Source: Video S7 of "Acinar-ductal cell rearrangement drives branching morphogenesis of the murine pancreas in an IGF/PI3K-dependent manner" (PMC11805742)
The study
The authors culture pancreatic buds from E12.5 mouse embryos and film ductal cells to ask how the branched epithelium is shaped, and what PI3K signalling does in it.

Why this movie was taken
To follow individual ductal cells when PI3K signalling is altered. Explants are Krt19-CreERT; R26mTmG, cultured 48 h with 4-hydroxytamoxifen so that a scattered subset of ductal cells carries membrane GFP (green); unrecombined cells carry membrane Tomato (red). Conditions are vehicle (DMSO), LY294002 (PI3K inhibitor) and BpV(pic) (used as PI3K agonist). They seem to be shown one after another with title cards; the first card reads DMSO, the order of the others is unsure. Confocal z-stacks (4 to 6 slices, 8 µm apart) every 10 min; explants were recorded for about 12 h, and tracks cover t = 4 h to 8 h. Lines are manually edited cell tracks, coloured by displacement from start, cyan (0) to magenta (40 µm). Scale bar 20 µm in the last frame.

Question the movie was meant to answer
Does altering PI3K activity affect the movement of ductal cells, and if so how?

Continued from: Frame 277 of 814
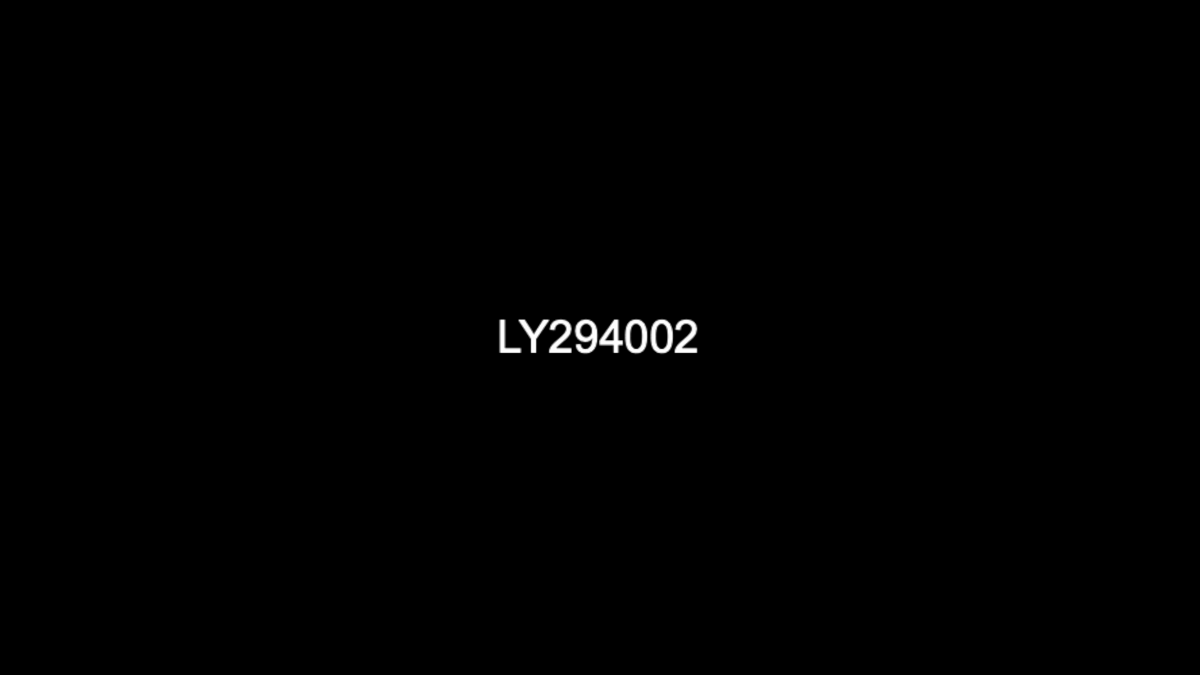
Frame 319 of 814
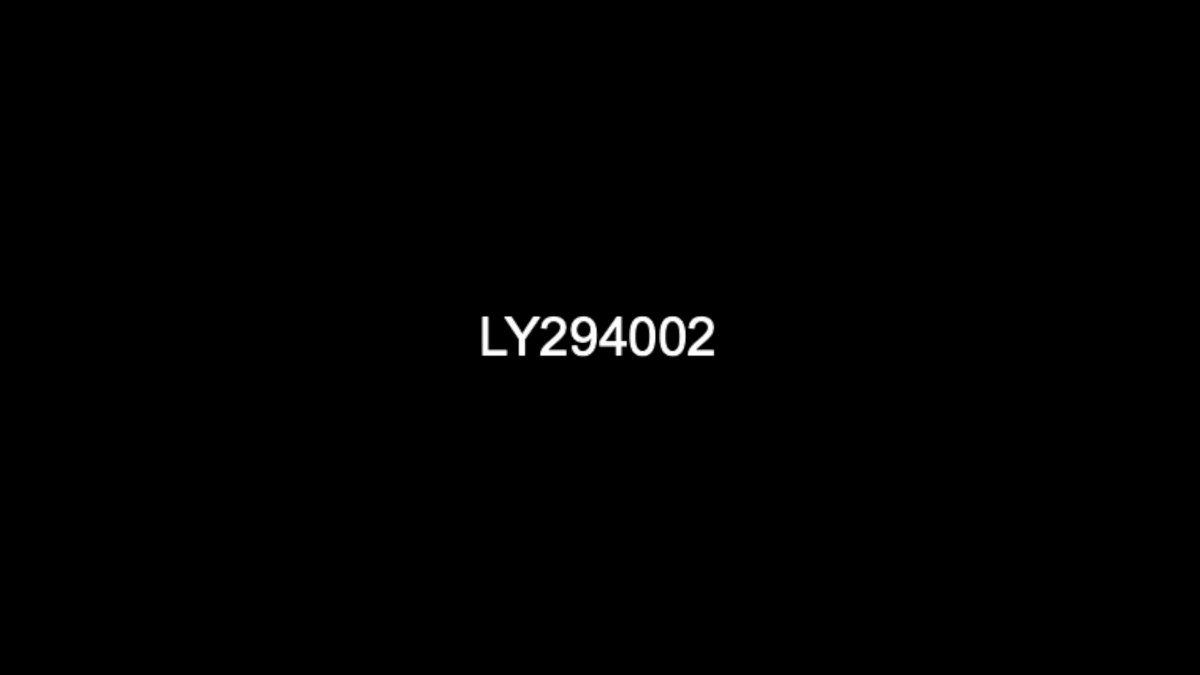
No PI3K-inhibited cells have appeared yet: the LY294002 title card is still up, so this interval reveals nothing about the tissue.

When they do appear, the cells will probably already have adapted to the drug. In other cells LY294002 lowers PIP3 and Akt activity within minutes, whereas the tracks here cover 4 to 8 h of recording. If the drug was present from the start, which the background does not say, what we see will be a sustained state rather than an acute response. That leaves time for slower effects of reduced Akt and mTOR signalling, such as less growth or altered junctions, to add to any direct loss of Rac-driven protrusion. A change in movement alone would therefore not tell us which branch of the pathway caused it.

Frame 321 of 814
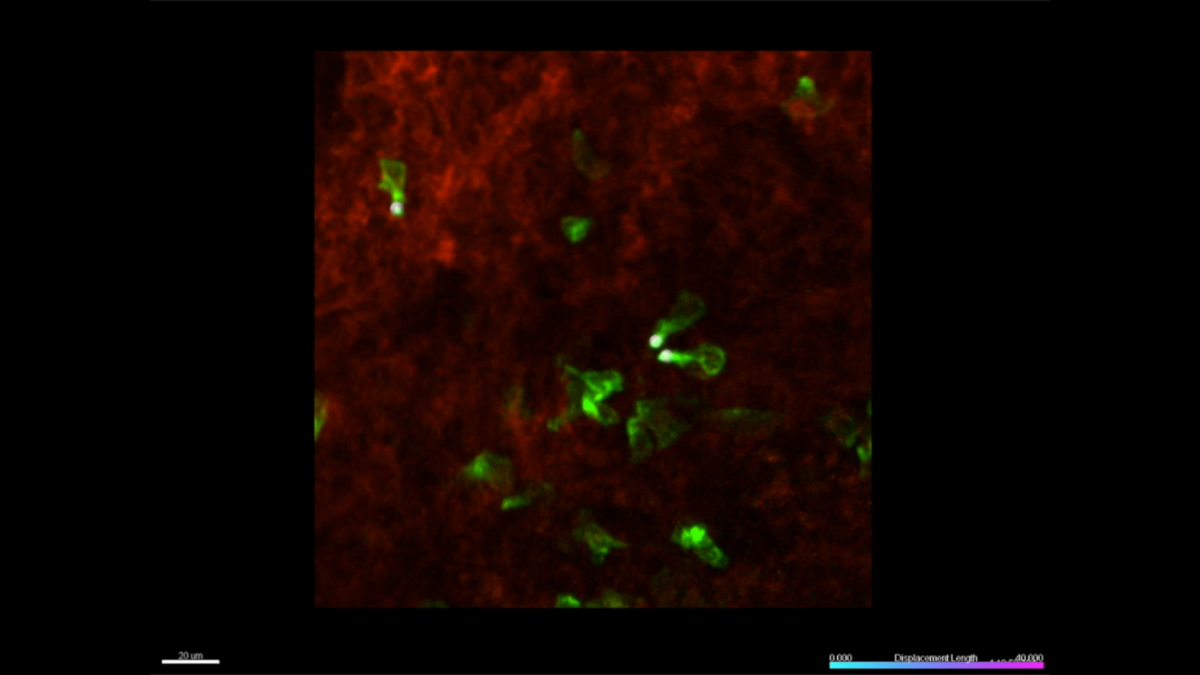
The PI3K-inhibited ductal cells are now visible, still alive and strongly shaped, though a first view cannot show how they move. Several are flask-like: the clearest tracked cell has a rounded body, probably holding the nucleus, on a thin bright neck, about 22 µm end to end. Membrane GFP is probably brightest in the neck because membrane is packed there around little cytoplasm. A second tracked cell points its narrow end to within about 6 µm of the first while their bodies splay apart, as expected of epithelial cells whose constricted apical ends meet near a shared lumen. No lumen or polarity marker is shown, so these ends could instead be basal attachments or processes.

Cells therefore keep elongated, tapered shapes under LY294002, without obvious widespread fragmentation, which argues against gross toxicity. The third tracked cell lies far from the pair, allowing a check for bulk drift. All three spots mark narrow ends, so tracks may report neck movement rather than whole-cell travel.

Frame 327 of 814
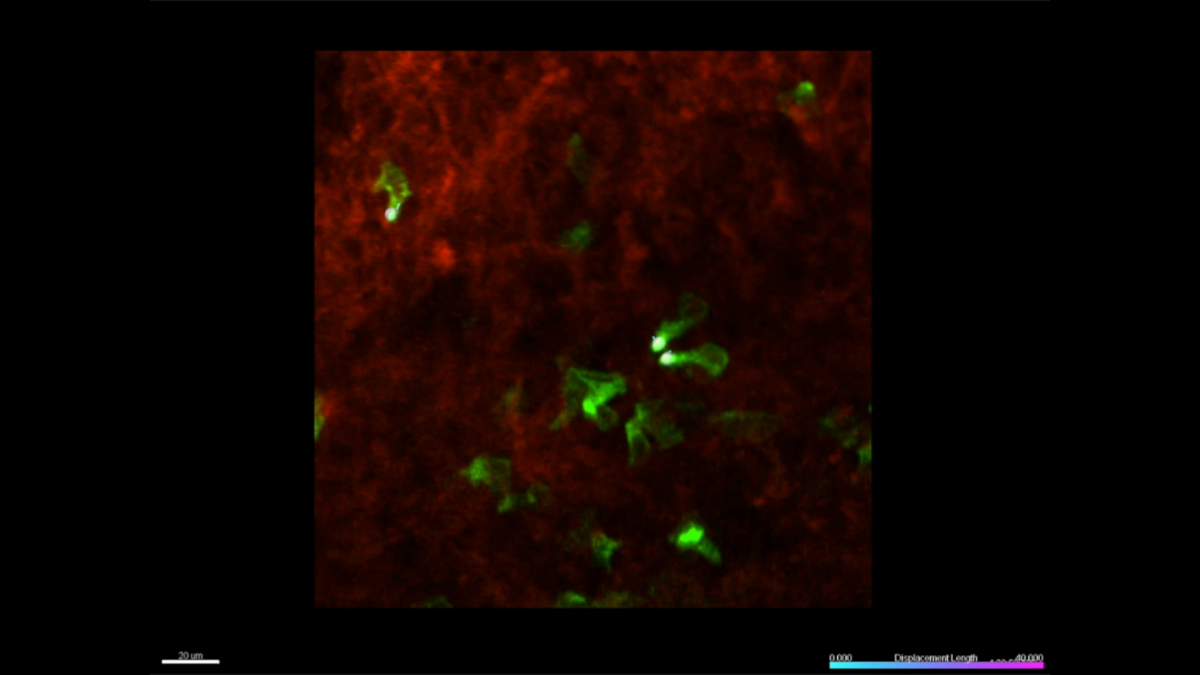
PI3K-inhibited ductal cells are still reshaping, so LY294002 has not frozen their cortex, but none has yet travelled appreciably over what is probably one 10-min step. The lone tracked cell bends its body into a ragged, hooked outline as its narrow end shifts about 3 µm, while the flask-like cell broadens its rounded end and keeps its neck. Actomyosin contraction or residual Rac activity could drive these changes, though focal shifts may contribute, as in the small untracked cell that dims.

The paired cells keep their narrow ends about 6 µm apart as both spots move only 1-1.5 µm in nearly the same direction. This fits anchorage to a common structure, perhaps the lumen, but one step cannot show that it is stable. Some upper GFP cells and a nearby Tomato landmark shift slightly the same way, whereas several lower cells barely move, so part of the tracked displacement may be local tissue carriage.

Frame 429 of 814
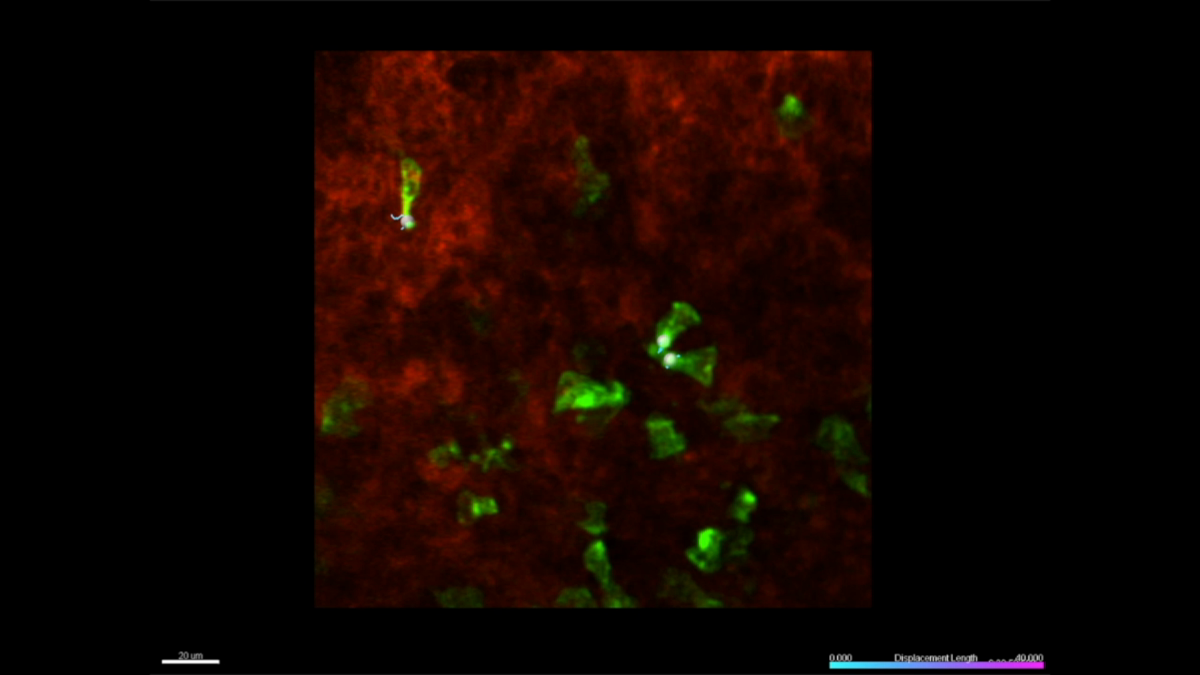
PI3K-inhibited ductal cells keep remodelling over what is probably two hours or more, but the tracked ones turn little of it into travel. The paired cells hold their narrow ends about 6-7 µm apart, with net shifts of only 1-2 µm, while their bodies pivot, shorten and broaden into fan-like wedges. This strengthens the case for stable anchorage, probably at a shared apical site, with contractile and neighbour forces reshaping the bodies. The lone cell smooths its ragged outline into a flask with a thin neck, its end creeping about 6 µm. Motility is not abolished, however: one small untracked cell appears to stretch or shift roughly 15 µm within about 20 min, ending against a dimmer neighbour, though loss of focus could mimic this.

Some cells may also be dying. At the end of the interval, one of two stacked compact cells gives way to a string of small specks, and bright beads appear beside a cell in another group. The whole field changes more across that step than across any other, so some time is probably missing and the break-up may have been slower than it looks. Lost Akt survival signalling could cause it, but so could normal turnover, phototoxicity or loss of focus, so toxicity is less safely excluded than the first view suggested.

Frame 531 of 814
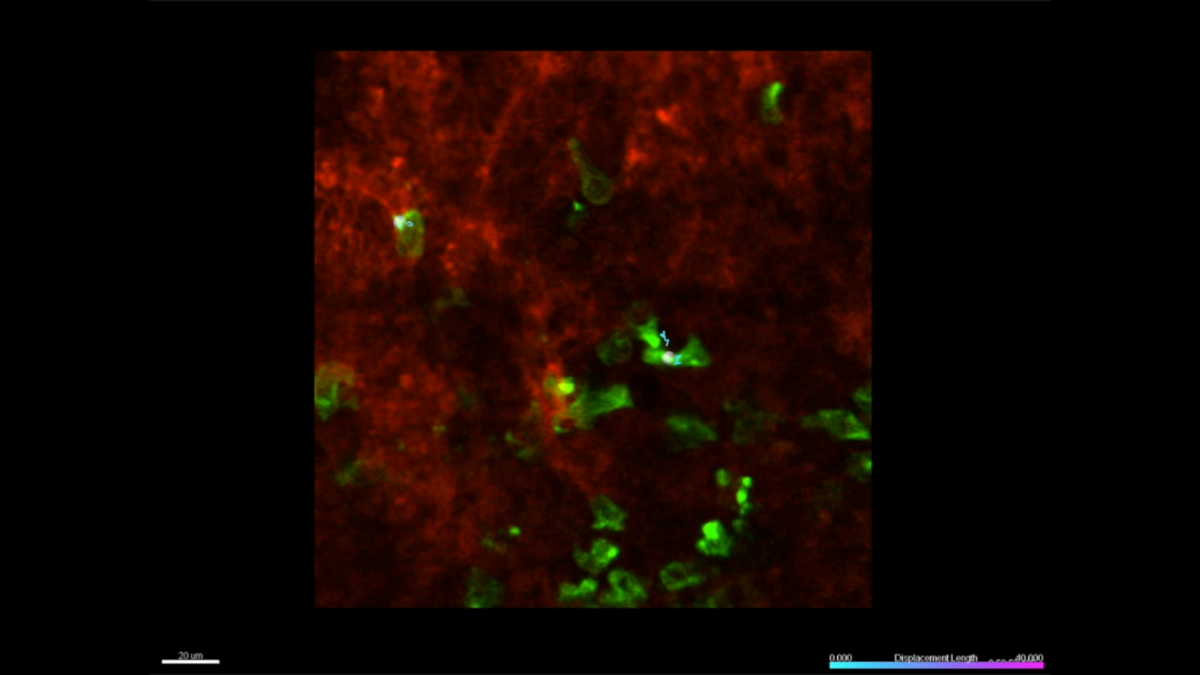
PI3K-inhibited ductal cells move their bodies a long way around ends that barely move, over probably two to three hours. The lone tracked cell shortens its flask, becomes wedge-shaped and swings its body about 15 µm past its spot, which shifts only 2-3 µm. This confirms that end tracking understates body movement; actomyosin contraction pivoting the cell about an attachment is likely. The paired cells keep their narrow ends close while the upper body thins, then collapses toward its partner. The two markers do drift apart, to about 10 µm, but mainly because the upper one slides along the neck before it is dropped. An untracked cell gathers its contents into a round body on a thin neck, perhaps as its nucleus shifts; entry into mitosis is possible, but no division is seen.

The fragmentation continues. In the lower group the beads become a chain of bright, rounded pieces beside a lobed, very bright cell, and the surviving member of the stacked pair shrinks to specks. Persistence over many images makes a brief focus change a poor explanation for the chain, so death or shedding of cell pieces is more likely there. Whether lost Akt signalling is responsible cannot be told without a death marker.

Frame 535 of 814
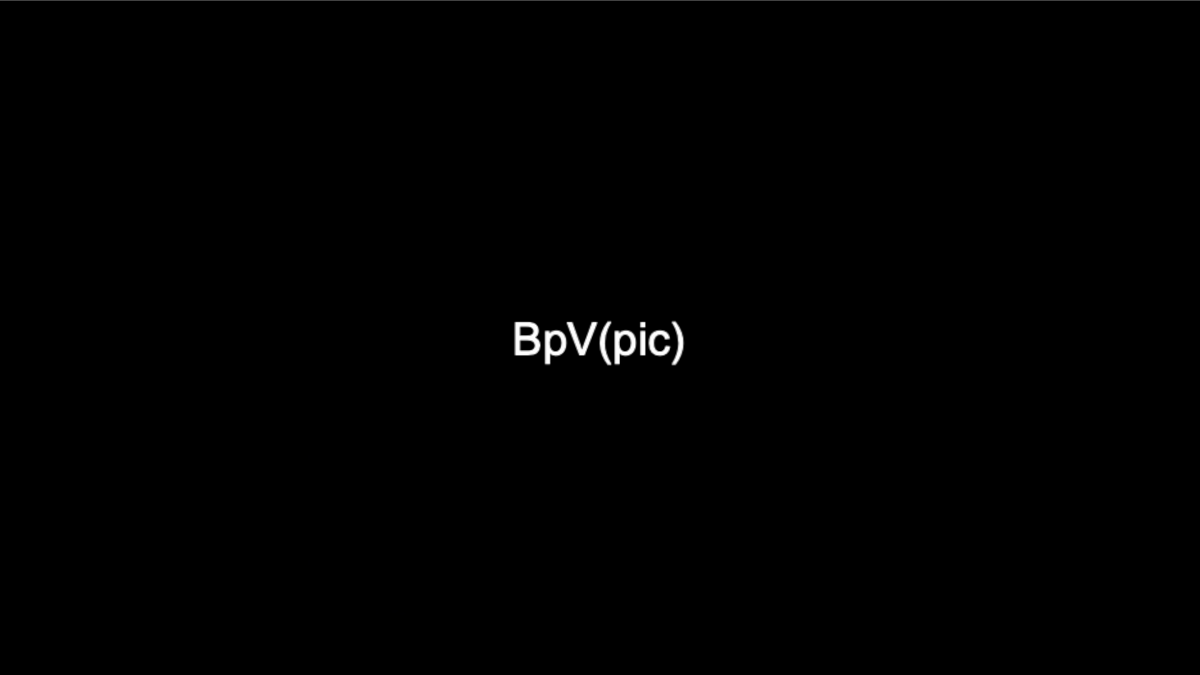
The PI3K-inhibited cells have left the screen and BpV(pic) is announced, so this interval shows no tissue event. Under LY294002 the three tracked ends stayed within about 8 µm of where they began and finished 2-5 µm away, advancing about 1.2 µm per image, whereas three of the four control cells finished 15-25 µm away at 2.4-3.0 µm per image. That fits PI3K helping to turn shape change into travel. In zebrafish islet cells, too, PI3K inhibition reduced fine protrusions but left overall membrane motility intact [PMC5818004]. The comparison is still only suggestive: the inhibited cells were marked at their narrow ends, and the lone one shifted its whole body about 15 µm round its end.

The next cells, in another explant, should test the opposite direction. If PIP3 limits movement, blocking PTEN should give more frequent or longer runs, with whole bodies relocating. If movement instead needs PIP3 confined to one side, raising it all round the membrane could produce many protrusions but little persistent travel. BpV(pic) also inhibits tyrosine phosphatases, which in other epithelia help stabilise cadherin junctions, so freer movement could come from looser adhesion rather than from PI3K signalling.

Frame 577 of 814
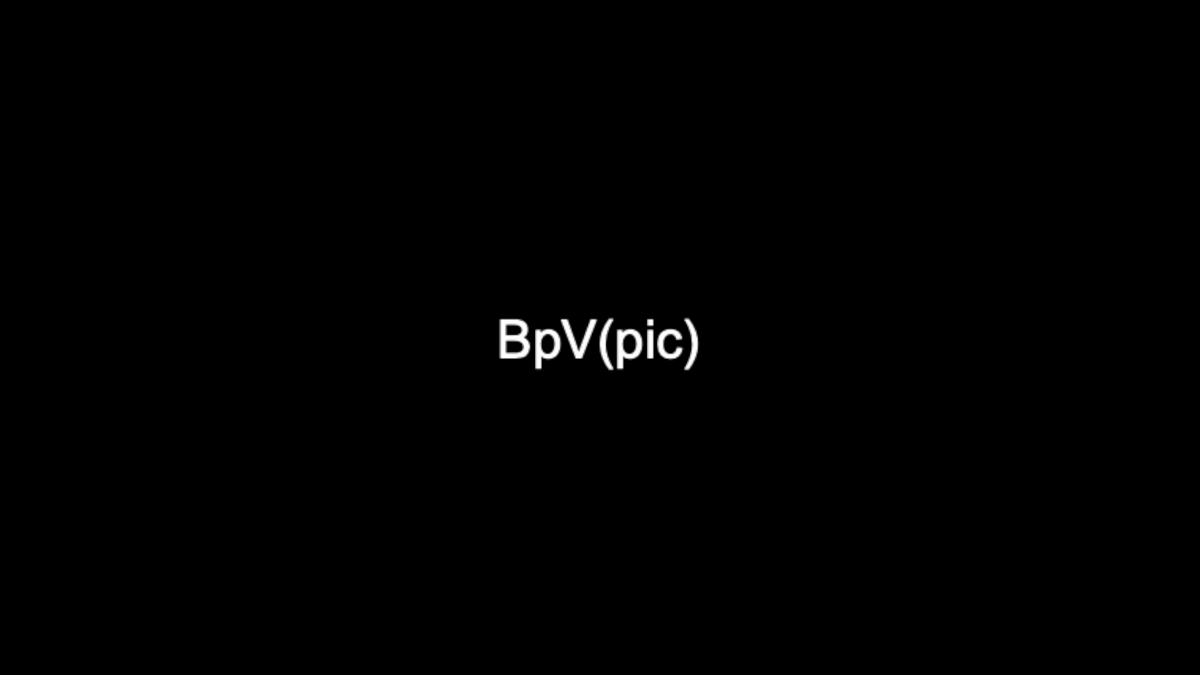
No BpV(pic)-treated ductal cells have appeared yet: the title card is still up, so this interval says nothing about the tissue.

One point to carry forward is that blocking PTEN does not itself switch PI3K on. It only slows the removal of PIP3, so the effect should depend on how active PI3K already is in each cell, and cells may respond unevenly. In other epithelia, PTEN also helps keep PIP3 away from the apical membrane, which supports apical identity and lumen formation. If the narrow ends that stayed put under LY294002 are apical attachments, the telling sign here would be ends that detach or slide along with their bodies. Bodies pivoting about fixed ends would instead suggest that anchorage survives the drug. Because marked ends understated body movement under LY294002, whole-cell outlines should be compared as well as tracks.

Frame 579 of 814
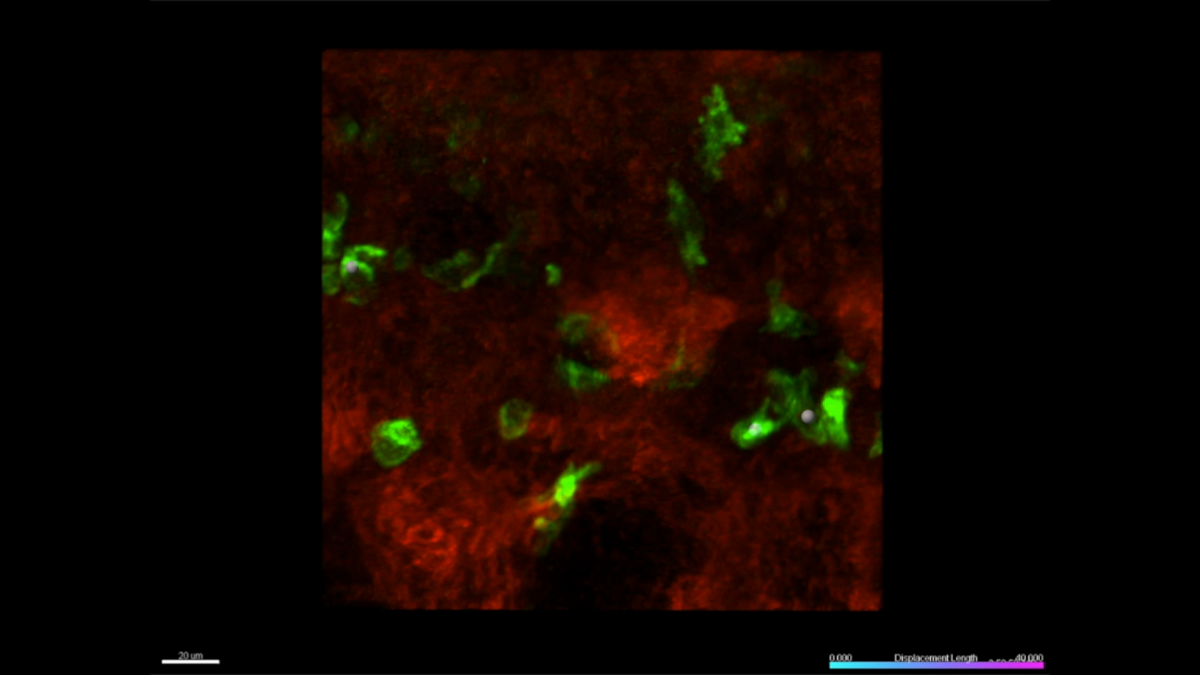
Ductal cells exposed to BpV(pic) are now visible, intact and varied in shape, but nothing about their movement can be read yet. Some are compact and rounded, about 11-17 µm across, while others are wedges or spindles with processes, so raised PIP3, if the drug achieves it, has not pushed all cells into one form. Two long cells, each about 30 µm, stand apart from the rest, and one has a ragged, knobbly outline. This could be PIP3- and Rac-driven ruffling, but also blebbing, or overlapping cells projected together. Similar elongated cells occurred in controls, so shape alone does not show a drug effect.

Tomato signal forms a small ring in the lower tissue, possibly a duct cut across its lumen, though no apical marker confirms this.

Three cells carry spots: two about 19 µm apart in one cluster, the third across the field, which allows a check for bulk drift. One spot lies between a dim and a bright body, so which cell it follows is uncertain.

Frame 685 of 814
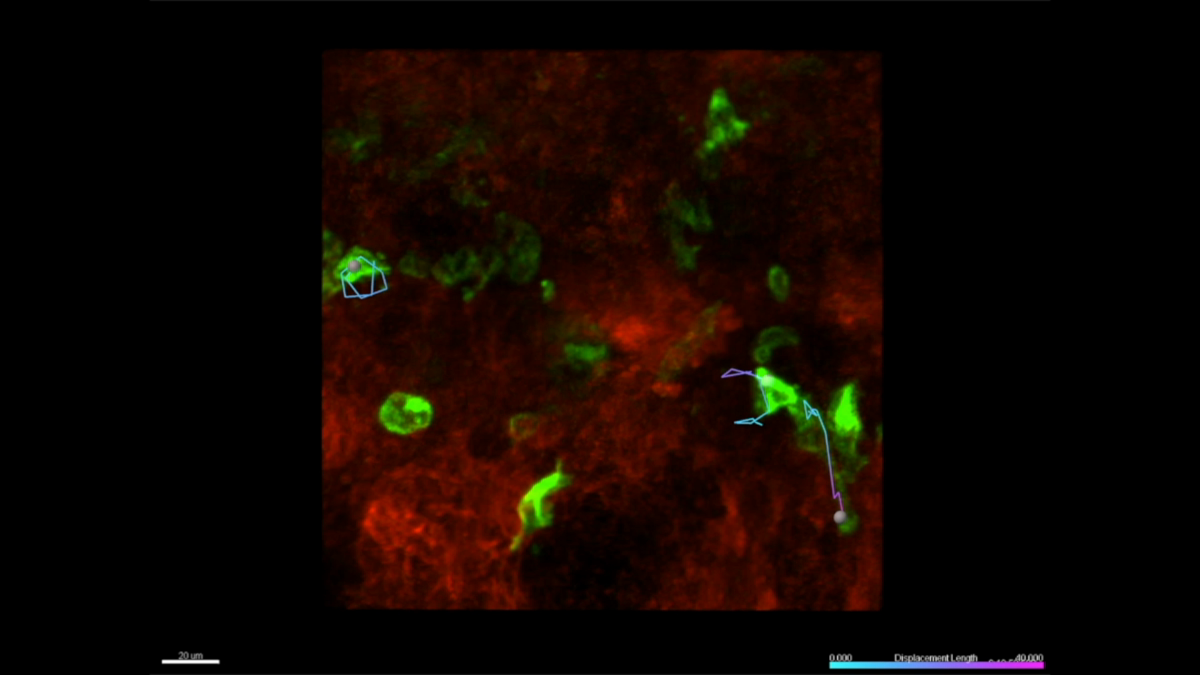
BpV(pic)-treated ductal cells make longer excursions over what is probably two to three hours, and neighbours head in opposite directions, so bulk carriage cannot explain them. One tracked cell starts compact, slides away from its place, arches into a crescent and gathers into a wedge. Its body relocates about 15 µm, though the spot's extra excursion and return partly follow the arch's edges. Protrusion followed by rear contraction is likely.

Its dim neighbour barely shifts, then sends a narrow extension past the bright cell, and its spot jumps about 30 µm to the tip. Dim GFP signal remains near the origin, so this is probably fast protrusion rather than whole-cell travel. The lone spot circles its cell's margins and returns almost to its start.

Among untracked cells, a rounded one shifts about 10 µm without dividing, while the knobbly cell smooths in place. Raised PIP3 could favour such movement, but looser junctions could too, and the control traveller covered a similar distance.

